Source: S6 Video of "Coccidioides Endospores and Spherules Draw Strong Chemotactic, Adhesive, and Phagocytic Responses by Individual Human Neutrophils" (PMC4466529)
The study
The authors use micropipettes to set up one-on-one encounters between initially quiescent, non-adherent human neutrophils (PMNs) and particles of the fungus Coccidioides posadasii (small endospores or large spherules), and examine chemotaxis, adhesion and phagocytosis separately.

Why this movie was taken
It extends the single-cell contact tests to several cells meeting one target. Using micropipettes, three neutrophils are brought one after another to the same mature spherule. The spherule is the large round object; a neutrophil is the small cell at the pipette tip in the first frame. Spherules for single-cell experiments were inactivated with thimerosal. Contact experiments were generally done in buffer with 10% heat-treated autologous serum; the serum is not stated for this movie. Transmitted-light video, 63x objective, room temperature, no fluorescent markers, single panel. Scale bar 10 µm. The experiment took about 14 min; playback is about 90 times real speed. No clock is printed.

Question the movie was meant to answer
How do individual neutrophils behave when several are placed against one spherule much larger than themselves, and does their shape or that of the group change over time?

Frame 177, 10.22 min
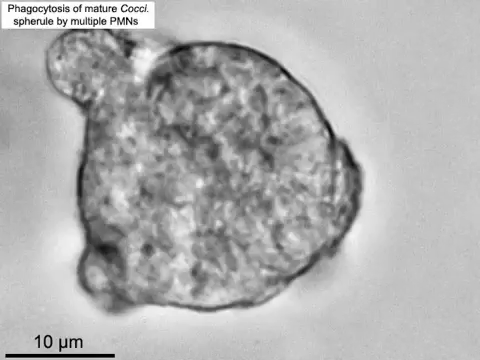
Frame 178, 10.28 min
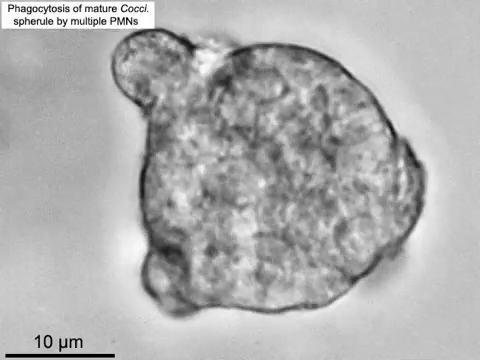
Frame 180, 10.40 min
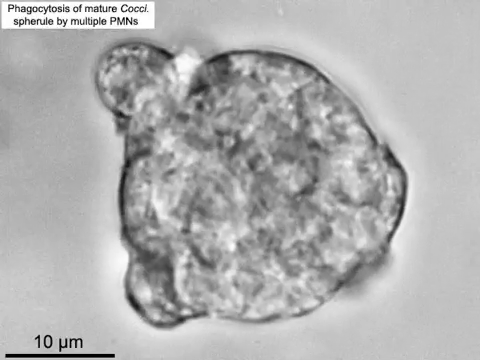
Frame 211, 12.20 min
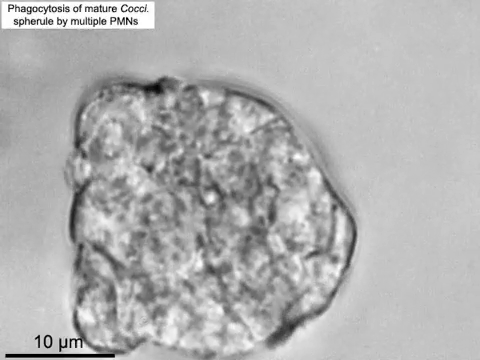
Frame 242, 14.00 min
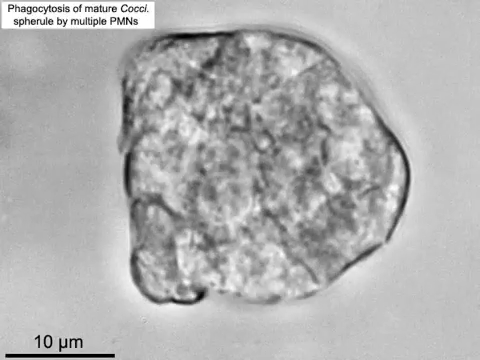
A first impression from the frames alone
Protruding cells merge into a compact outline with straight, tangent edges and a persistent corner. The third neutrophil begins as a rounded knob with a deep cleft and ends almost flush. Its two free edges run as nearly straight lines tangent to neighbouring wall and meet at a blunt corner that lasts over 2 min. The fungal wall visible beneath it stays curved. The edge may therefore be stretched like a tent over the cell's thick body instead of following the wall, suggesting high cortical tension or exhausted surface reserve. The group's outline approaches one smooth contour although each cell seems to spread from its own contact, so whether neighbours join or only fill their own notches is open.

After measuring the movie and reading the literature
One neutrophil flattens tent-like; the group never merges
One of three neutrophils on a large fungal spherule flattened from a knob into a rounded tent with nearly straight sides, but its neighbour stayed a notched knob and a separate stretch of fungal wall remained between them, so the group did not merge into one smooth outline.

What cannot be tested comes first: this movie has one focal plane, no tension readout and no markers. It can show an outline, not its cause or its 3D form.

When a neutrophil meets a spherule about three times its own diameter it cannot swallow it and flattens instead. The question was whether three such cells draw into one taut outline. They do not, but 1 of the 3 takes a distinctive shape.

Cell 3 begins as a knob 6.1 um high with a deep cleft and settles at about 3.3 um. In frames 218-238 its flanks are straight, with curvature near zero against 0.08 per um for the spherule. A tent of straight tangents over a rounded tip fits it better than a rounded cap in 27 of 27 frames, for three window widths. Synthetic images and simulated uneven walls (0 false tents in 120 caps) show that the comparison works. The 'corner' is a blunt dome of 4.3-5.4 um radius, seen in focus for about 1.4 min. In frames 240-242 the left flank turns convex and the tip radius has grown, so the shape may be rounding slowly.

The group claim fails. Cell 2 keeps its height, and a notched cap fits it better in 12 of 14 frames. A distinct, outward-curved piece of wall lies between cells 2 and 3. The straight left edge is separate pieces in line. That wall was already flattish before cell 3 spread, and the untouched spherule has equally flat stretches, so the first reader's refuting condition is met for the middle of the edge, though not for cell 3's protruding flanks.

Other movies help little. One cell in S5 leans to the tent, just after release from a pipette; S3 is uninformative; S4 goes the other way. Cell 1 is too flat to judge.

The best explanation is ordinary frustrated phagocytosis: the margin spreads while the thick body stays put. The paper reports this flattening, with area of about 300% and raised tension in single cells. A taut surface is plausible but inferred. Uniform tension at equilibrium should give a spherical cap, as an adhesive model of flat spreading predicts, so a tent needs something more: a stiff body, uneven stress or incomplete relaxation. Exhausted reserve is undecided.

The paper prints the final shape in Fig 6B without comment in the text I found. What remains new is a small geometric detail of one cell. A z-stack of membrane-labelled cells would decide whether it is real in three dimensions.

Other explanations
1. Spherical cap at uniform-tension equilibrium: disfavoured for cell 3 (cap never better in 27 frames; controls), not for cell 2. About 5%.

2. Projection or focus effect, a rounded 3D cap with lamella out of plane: not testable without a z-stack. Focus changes around frames 212-217 sharpen the corner. The fit is stable over 27 frames of drift, but one view direction is all there is. About 13%.

3. The spherule's own flat facet: true for the middle of the left edge, but cannot explain flanks of a cell protruding 3.3 um; wall unevenness did not create a false tent (0 of 120). About 5% as the sole cause.

4. Neighbours join: against it in the focal plane; sheets above or below not tested. About 2%.

5. Exhausted membrane reserve holding the corner (contributor, not exclusive): undecided, about 25%. If the shape were axisymmetric out to the tangent circle, total area would be about 650 um2, about 3 times a resting cell of assumed radius 4.1 um, near the paper's plateau; but the visible margins lie inside that circle (by eye), so the area may be much less. The slow late rounding speaks mildly against a fixed limit.

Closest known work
Nearest: PMC4466529 (source, opened). Same cells; prints the final shape and measures single-cell flattening, area and tension. Left as new: only the measured tent-versus-cap profile of one cell and the showing that the group edge is composite.

PMC9455874 (opened in passages): model of spreading on flat surfaces; adhesion alone ends in a spherical cap, protrusion gives a forward-bulging lamella said to match phagocytes on large particles. A non-cap profile is thus already expected; it differs in the flat substrate and no tangent tent in passages read.

PMC3029235 (opened in passages): thin lamella versus pedestal on 3.2 um targets, tension driving inward motion; small targets, full engulfment.

PMC6471475 (opened in passages, review): wrinkles as membrane reserve; tension stopping ruffling. No large-target profile in passages read.

PMC7184738, PMC12256248 (not opened, search openings only): neutrophil swarming on Candida.

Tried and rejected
Whole-outline solidity rises from 0.94 to 0.97, which leans towards the first reader's smoother group, but the segmentation is affected by focus, frame edges and masked labels, so it was not used. A polar trace failed; a threshold trace leaked through shading. Circle fits with R above 13 um (frames 216, 218, 228, 230) were replaced by constrained fits. S3/S4 fits contaminated by pipettes were replaced with free-side fits. Cell 1 is too low to separate tent from cap. The 'bare wall' arc at upper right is partly covered by cell 1's flank (0.09-0.19 per um late) and was not used as a control. Area outside the circle was not used because of an outward tracing bias.

